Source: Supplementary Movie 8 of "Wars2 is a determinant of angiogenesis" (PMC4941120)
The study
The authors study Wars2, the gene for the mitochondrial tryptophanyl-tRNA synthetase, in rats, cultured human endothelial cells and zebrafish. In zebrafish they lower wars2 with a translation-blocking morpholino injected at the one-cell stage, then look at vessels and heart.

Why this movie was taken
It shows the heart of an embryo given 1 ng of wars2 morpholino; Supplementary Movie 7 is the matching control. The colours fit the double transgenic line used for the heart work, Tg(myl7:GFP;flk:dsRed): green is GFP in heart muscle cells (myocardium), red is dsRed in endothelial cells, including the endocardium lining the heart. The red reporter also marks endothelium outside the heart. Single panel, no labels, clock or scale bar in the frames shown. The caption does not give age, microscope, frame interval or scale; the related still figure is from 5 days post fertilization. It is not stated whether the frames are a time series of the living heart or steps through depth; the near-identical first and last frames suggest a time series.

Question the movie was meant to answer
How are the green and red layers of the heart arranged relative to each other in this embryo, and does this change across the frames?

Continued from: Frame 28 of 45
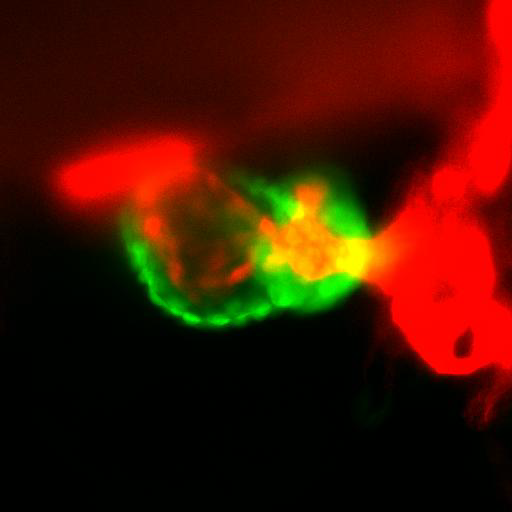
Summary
This zebrafish heart beats regularly, with its two chambers alternating. Ventricular contraction begins around frames 2, 18 and 33, giving a beat of about 15.5 frames; without a frame interval, heart rate is unknown. In systole (frames 3–4, 19–20 and 34–35), the GFP-positive ventricular muscle shortens modestly, but its dsRed-positive endocardium collapses into strands between outflow base and canal, leaving a wide dark pocket. Meanwhile the atrial lining opens around a lumen that is largest at frames 4, 20 and 35. The exchange then reverses (frames 5–7, 21–23 and 36–38): the atrium closes, the ventricular lining re-expands into a pouch, and the pocket flattens to a crescent, probably as jelly or fluid is displaced. A slow phase follows (about frames 8–17, 24–32 and from 39), in which the atrium stays compact and the nearly full ventricle lengthens a little at both ends. Frames 1, 16 and 32 look alike because they share the end of this phase. The notes stop at frame 28; frames 29–45 complete this slow phase, repeat the beat once and enter the next slow phase.

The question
The movie answers this clearly for one plane of one embryo. Myocardium surrounds endocardium in both chambers. In the ventricle, a thin muscle band is separated from its lining by an uneven dark space, widest in systole (frames 4, 20, 35), reduced to a pocket or crescent during filling (frames 6, 21) and still present near maximal filling (frames 1, 16, 28). The atrial lining stays close to its muscle. The arrangement changes cyclically, with no lasting change over three contractions. In the control, the relaxed ventricular lining lies near the lower wall: about 10 pixels separate them centre to centre, against nearly 40 along this embryo's outer curve, in ventricles of similar image size. The control gap also widens in systole, but less. This supports a real difference between the two embryos, although view and magnification may not match exactly and one embryo each cannot establish that knockdown caused it. The gap's contents remain unidentified.

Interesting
First, the separation is mainly ventricular. Jelly clearance or layer attachment may fail differently between chambers. I am confident of the difference in this plane, not of its cause. Hyaluronan staining, three-dimensional imaging, more controls and wars2 mRNA rescue would test it.

Second, the endocardium moves much further inward than the muscle in every beat. In early tubular hearts, jelly acts as a filler that lets modest shortening close the lumen (PMC6463132), and retained jelly could do so here. The motion is clear, the function a guess. Tracking both layers with labelled blood cells, before and after hyaluronidase, would test it.

Third, no atrial lumen is visible for roughly two-thirds of the cycle, and it reopens just as the ventricle contracts and a passage appears through the canal. The control atrium also expands during ventricular systole, but then empties gradually and keeps an open lumen. Backflow through an immature canal, venous filling aided by ventricular pull, or slow atrial relaxation could each explain the mutually timed filling; a low circulating volume could explain the closed chamber. Slow conduction is possible but is not shown, since the control ventricle also waits until its atrium has emptied. The timing is fairly certain, the cause is not. Labelled blood cells, together with calcium or voltage imaging at a known frame interval in controls and knockdowns, would separate these.

